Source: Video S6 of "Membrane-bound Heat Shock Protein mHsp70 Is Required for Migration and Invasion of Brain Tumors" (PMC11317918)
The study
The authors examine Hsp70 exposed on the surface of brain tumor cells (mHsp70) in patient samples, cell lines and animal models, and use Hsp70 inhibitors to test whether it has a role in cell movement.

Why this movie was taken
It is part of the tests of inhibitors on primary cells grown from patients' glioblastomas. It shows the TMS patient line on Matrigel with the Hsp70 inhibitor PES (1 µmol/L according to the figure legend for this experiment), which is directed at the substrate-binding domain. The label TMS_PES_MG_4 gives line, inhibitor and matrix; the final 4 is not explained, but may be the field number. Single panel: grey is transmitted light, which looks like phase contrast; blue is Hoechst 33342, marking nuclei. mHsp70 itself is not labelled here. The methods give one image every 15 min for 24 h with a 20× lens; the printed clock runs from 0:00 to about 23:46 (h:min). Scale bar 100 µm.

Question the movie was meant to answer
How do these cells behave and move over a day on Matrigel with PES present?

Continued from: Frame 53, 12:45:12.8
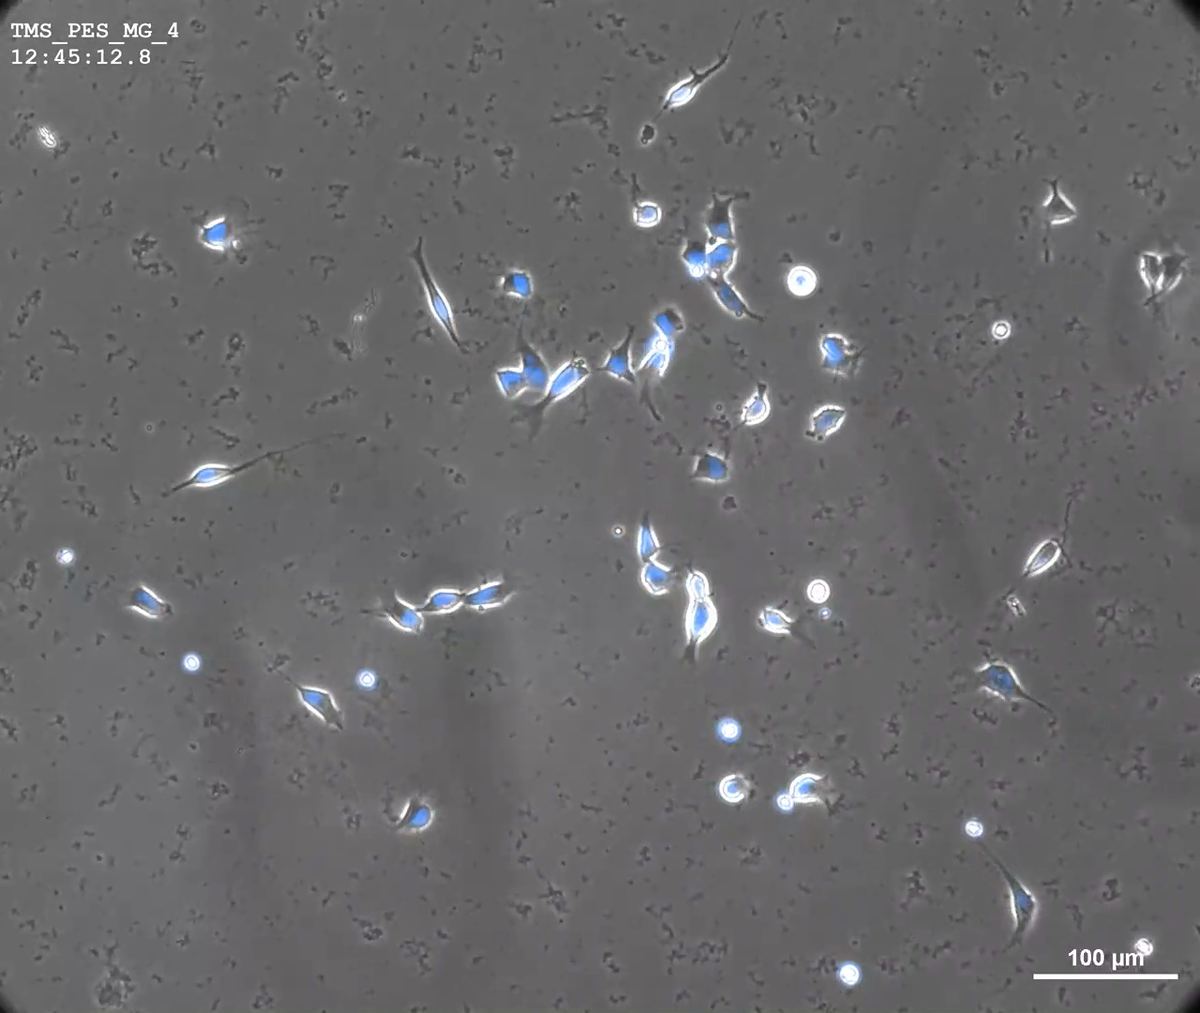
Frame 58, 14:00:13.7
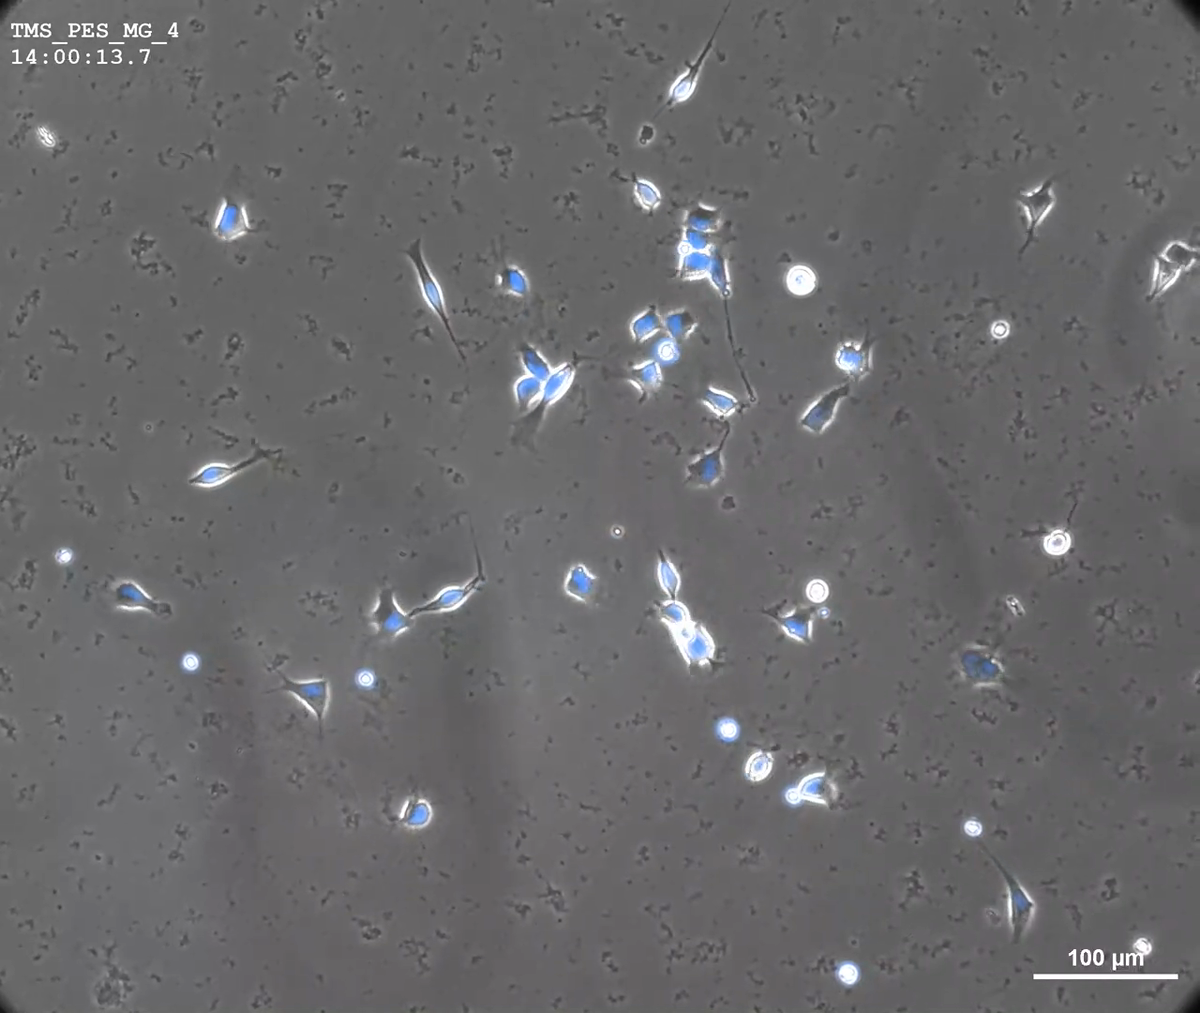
The cells are breaking up one guided assembly while building long links elsewhere, still with PES present. The former lower spindle, which had just joined the two-body cluster, rounds by about 13:00, detaches and heads back toward the group, covering roughly 65 µm by 14:00. At about 50 µm/h this is faster than most earlier compact migrants, and its reversal shows that the guidance I proposed was at most temporary. The middle chain member then sends a thin process past the vacated place.

Between the upper chain's lowest cell and the compact cell below, a link nearly 80 µm long appears faintly by about 13:15, then becomes distinct. It most likely grew from the upper cell, so long protrusions can still be built. The lower cell shifts about 25 µm beside its tip and gains contact with the cell beneath.

The far-right cell rounds again within 15 minutes but keeps its strand, supporting an anchored, reversible cycle. No clear division appears.

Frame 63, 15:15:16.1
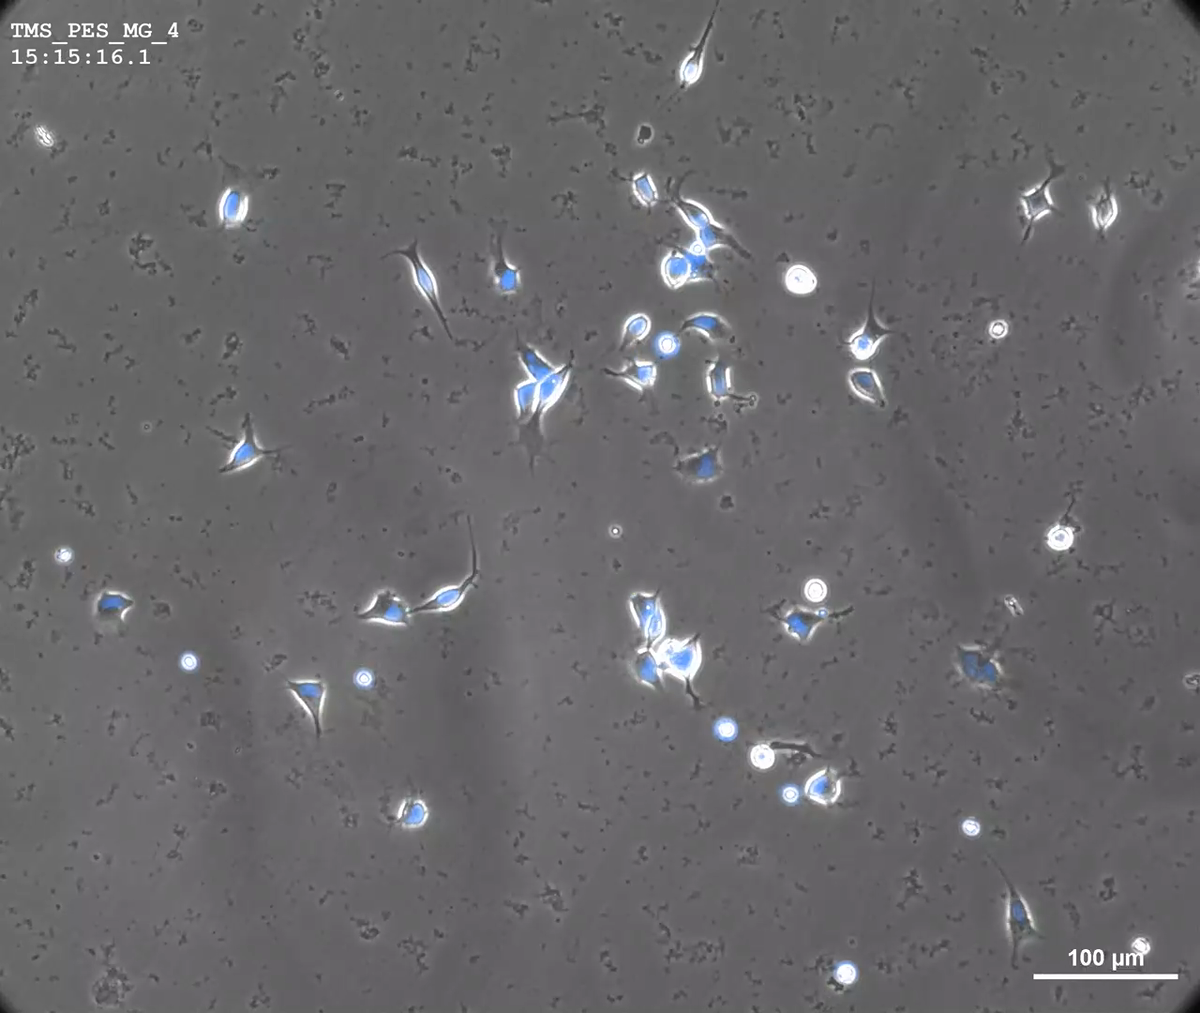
The cells keep trading contacts with PES present, and the nearly 80 µm link was short-lived. By 14:15 it has parted at its upper end; the upper cell retracts while the freed strand collapses over about 30 minutes into a kinked remnant beside the lower cell. This looks like tension released around a distal anchor. Because the remnant stayed with the lower cell, my attribution of the link to the upper cell is now uncertain. The cell beneath also withdraws its process.

The former lower spindle continues its reversal, moving about 45 µm to join the lower cluster by about 14:45, then sliding closely along one member. At upper right, a weakly stained cell separates from its partner, rounds, and travels roughly 60 µm before elongating again, so rounding once more accompanies motility. On the far left, a cell advances about 25 µm along its process, then spreads several new ones. A rounded lower cell extends a blunt process of 30-40 µm. No clear division appears.

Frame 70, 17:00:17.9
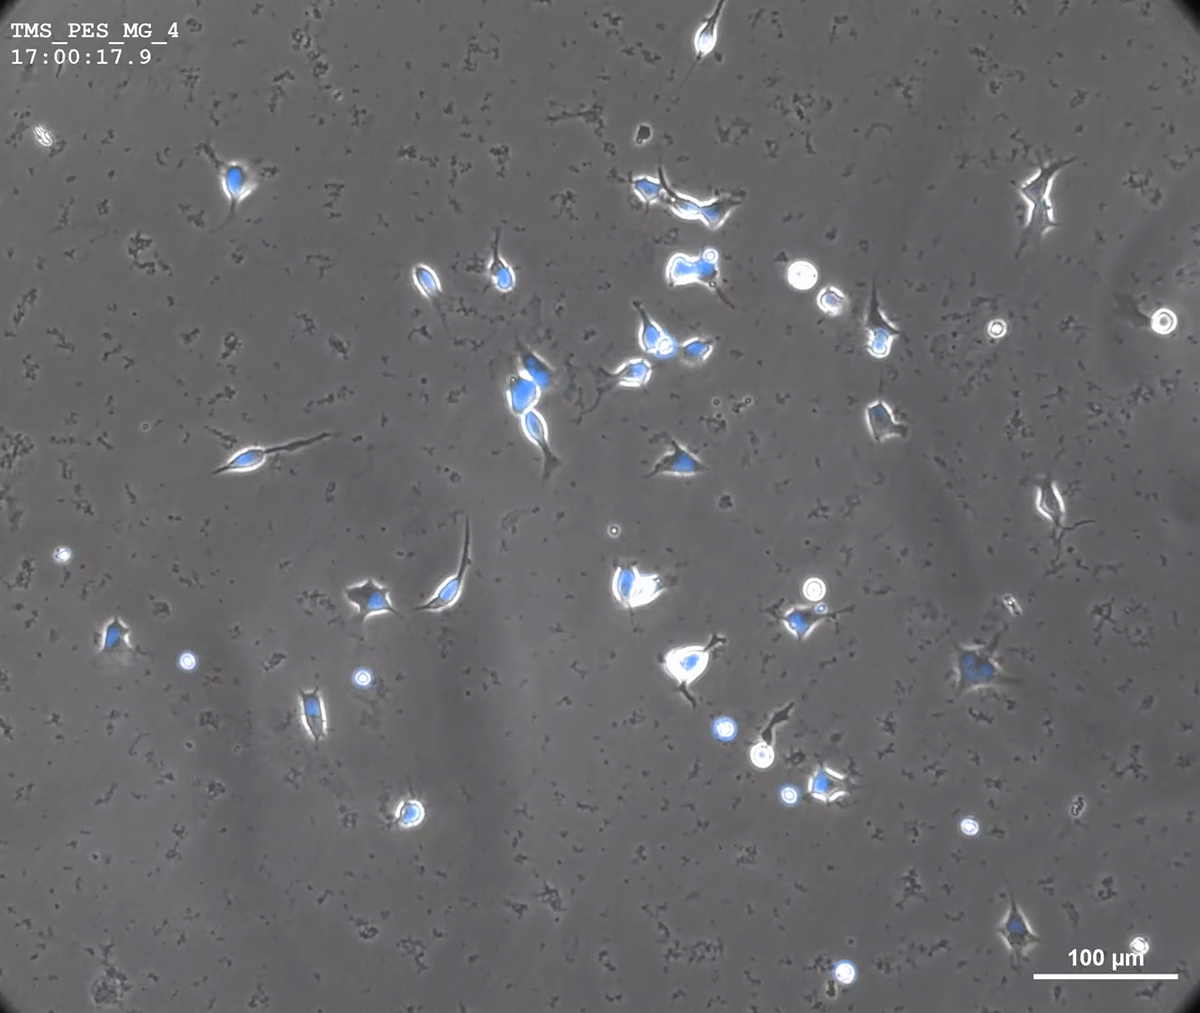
One compact cell sustains fast migration for almost two hours with PES still present. The cell beside the kinked remnant stays small, leaves fragments behind at that spot and covers about 95 µm to reach the stationary round cell, roughly 55 µm/h, with brief contact with a neighbour on the way. The weakly stained cell seen after 7:15 was faster, but was followed for only an hour. Because the migrant abandons the remnant, my hint that the broken link belonged to this cell is weakened.

In the lower cluster the middle cell is stretched between its partners until about 16:15. Within the next 15 minutes it lets go on one side and recoils onto the other cell, as expected if opposing traction exceeds adhesion. The freed cell extends a process of about 40 µm, then largely withdraws it.

Polarising need not mean moving: the far-left cell changes from several processes to a long bipolar spindle while its nucleus stays put. The anchored far-right cell re-spreads and shifts about 25 µm, and two weakly stained upper-right cells reunite. No clear division appears.

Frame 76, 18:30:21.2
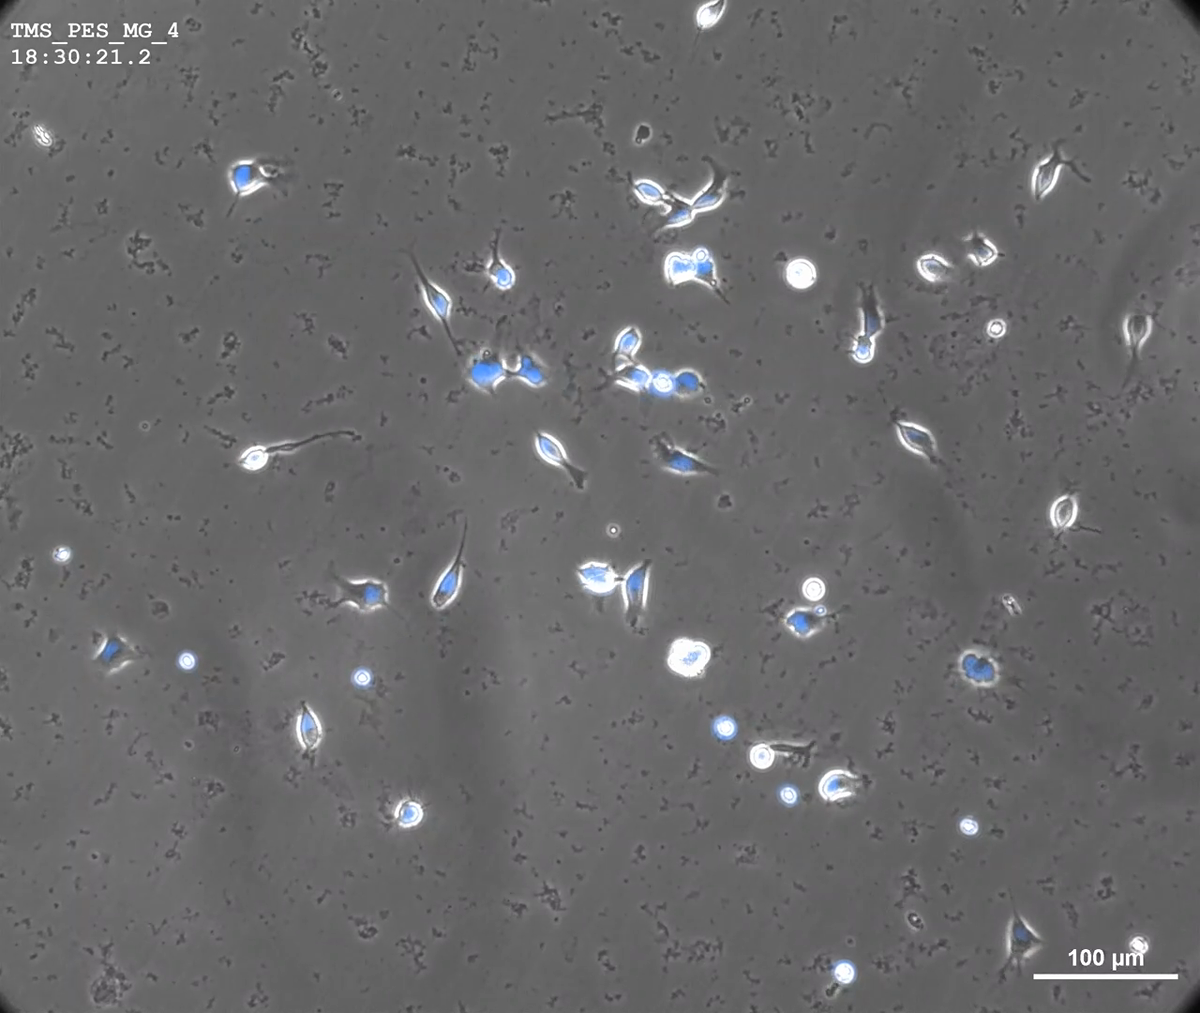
The cells repeat contact, release and re-spreading with PES present, and compact migrants stay fast. The migrant that had reached the stationary round cell leaves it and covers roughly 70 µm, close to 50 µm/h. A weakly stained upper-right cell, parting from its partner at about 17:30, moves some 45 µm toward it. They end close but apart, so attraction is only a guess.

In the lower cluster, the recoiled pair makes about a half-turn around its contact, then both cells flatten by 18:15-18:30, still narrowly joined. Cell-cell adhesion probably holds while each cell pulls on the matrix. Their former partner does the opposite, withdrawing its processes to become a smooth sphere at 18:15, then bulging; blebbing, death or mitotic rounding are open.

The left cluster loses its lower cell, and the remaining two slide apart. A flat lower-right cell contracts, while a far-right round cell becomes a spindle. No clear division appears.

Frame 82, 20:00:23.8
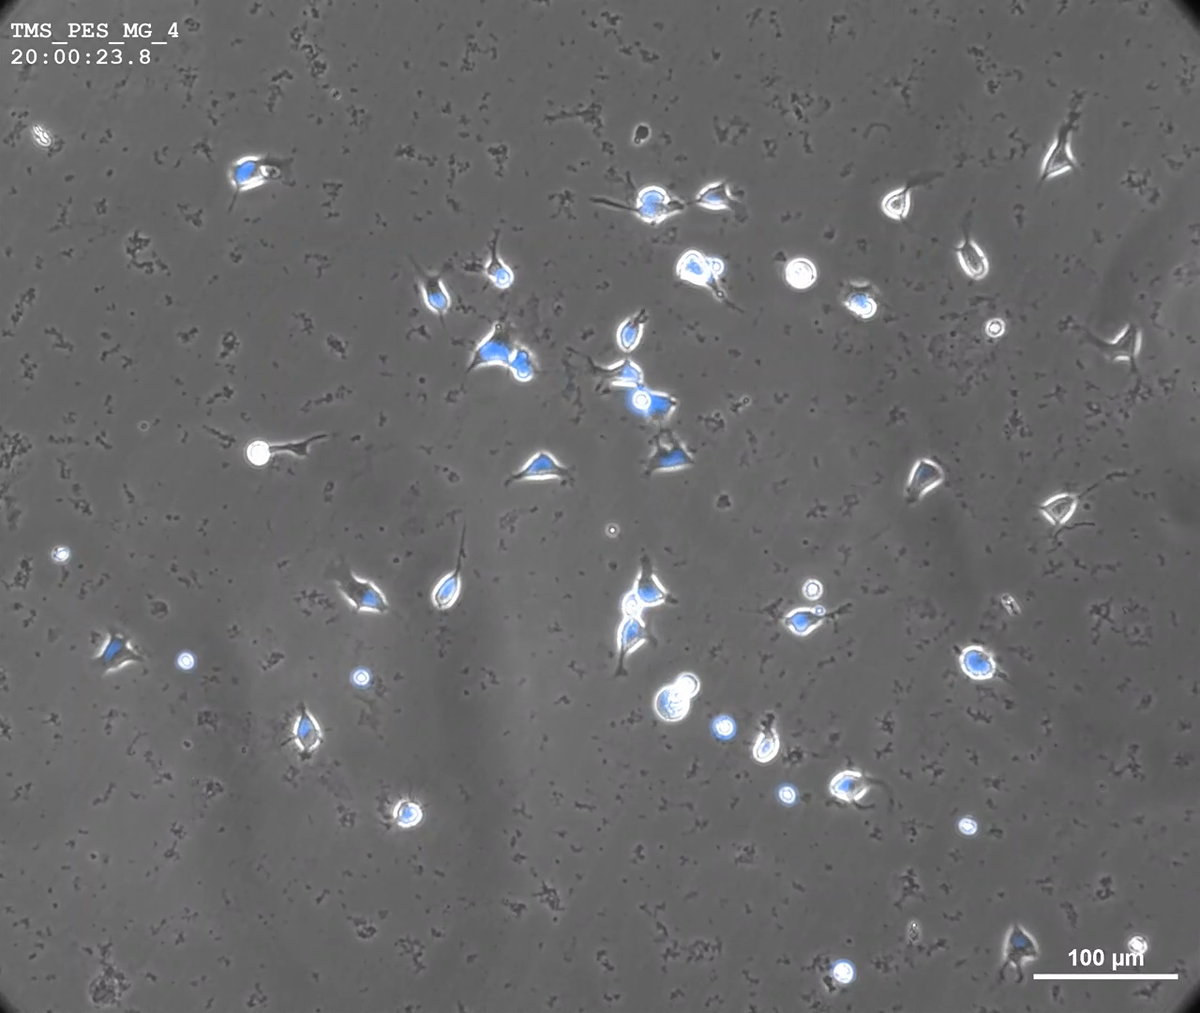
One cell now looks like the movie's best candidate for an attempted division with PES present. The smooth sphere that began bulging at 18:30 elongates, and its Hoechst signal, one compact nucleus at 18:00, stretches into clumps along the long axis by 19:00 and forms two main masses toward opposite ends at 19:30-19:45. Rounding followed by polar DNA masses would fit chromosome segregation. Yet by 20:00 the outcome is two unequal attached bodies with nearly all the Hoechst in the larger one, so cytokinesis has not shared out the DNA. Failed division, or a fragmenting nucleus in a blebbing, dying cell, are the main readings.

Its former partners stay joined while turning again: they contract side by side at 19:00, overlap, then re-spread end to end, consistent with cell-cell adhesion outlasting changes in matrix grip. The left cluster's pair also draws back together, whereas the middle cluster's upper cell retracts its process and separates.

The two weakly stained upper-right cells meet by 18:45, then part within 15 minutes; one moves roughly 50 µm away, so lasting attraction is unlikely. A rounded lower cell withdraws its process, then regrows one by 20:00.

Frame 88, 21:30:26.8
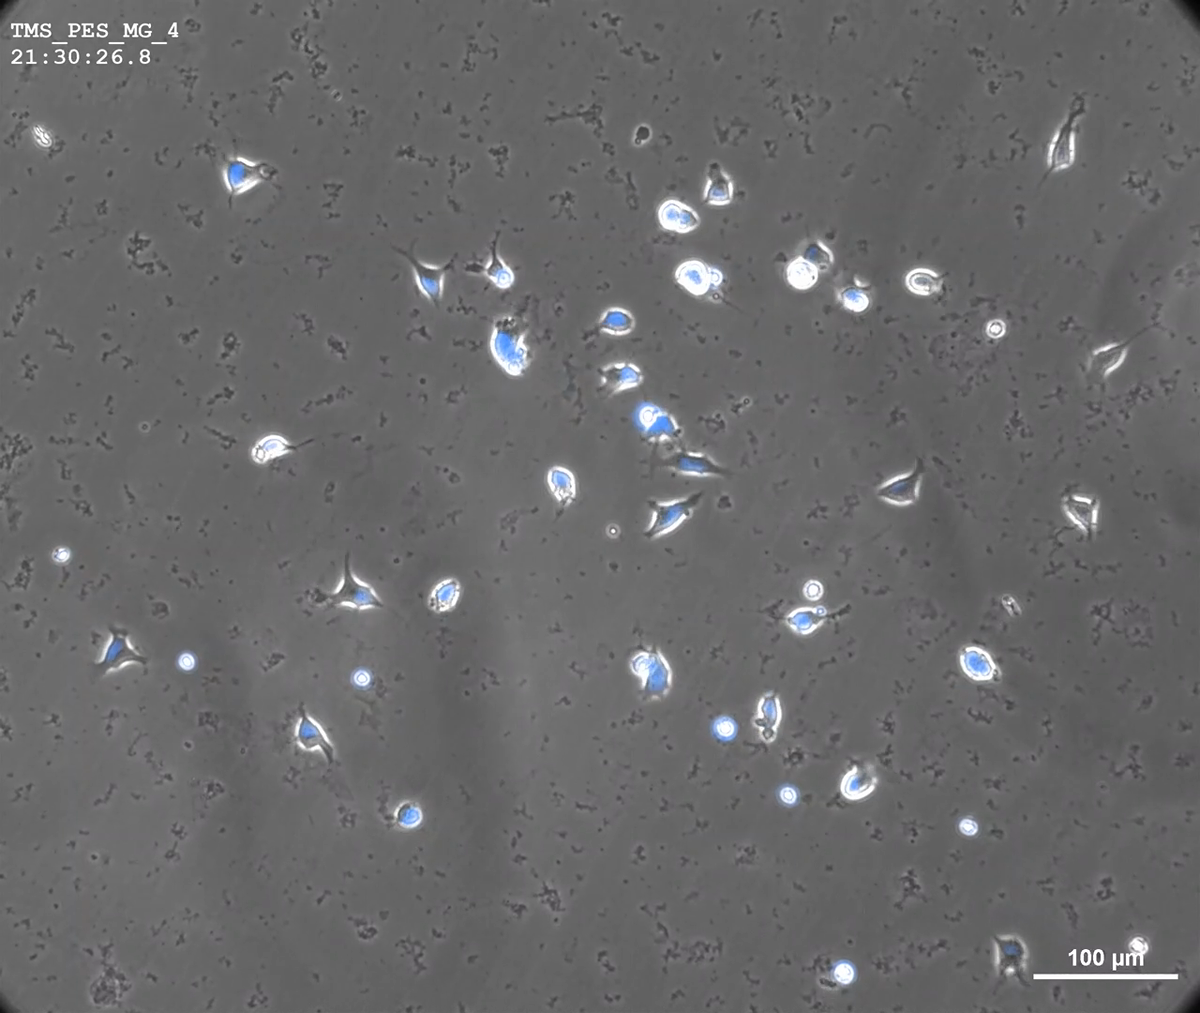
The cell that looked like the best division candidate loses its grip on the Matrigel and is probably dying. Its larger body swells into a pale, thin-walled dome by 20:15-20:30 with the Hoechst signal pushed to one side, as when a damaged membrane balloons. It jumps roughly 80 µm, then about 105 µm, in successive 15-minute steps and leaves the field by 20:45. That is several times faster than any crawling seen here, so it was probably carried passively. Failed division before death remains possible; no pair of daughter cells formed in view.

Attached cells keep migrating with PES present. In the lower cluster, which now clearly includes a bright body between the two spread cells, the upper cell breaks free by 20:30 and moves about 50 µm toward the middle cluster; the remaining two contract and overlap. A compact, weakly stained upper-right cell travels roughly 70 µm, mostly after 20:30, and spreads against the stationary round cell.

Rounding still reverses: the far-right cell rounds by 20:15 and elongates by 20:45. A left round cell elongates between 21:00 and 21:15 as its process is largely absorbed, probably by contraction.

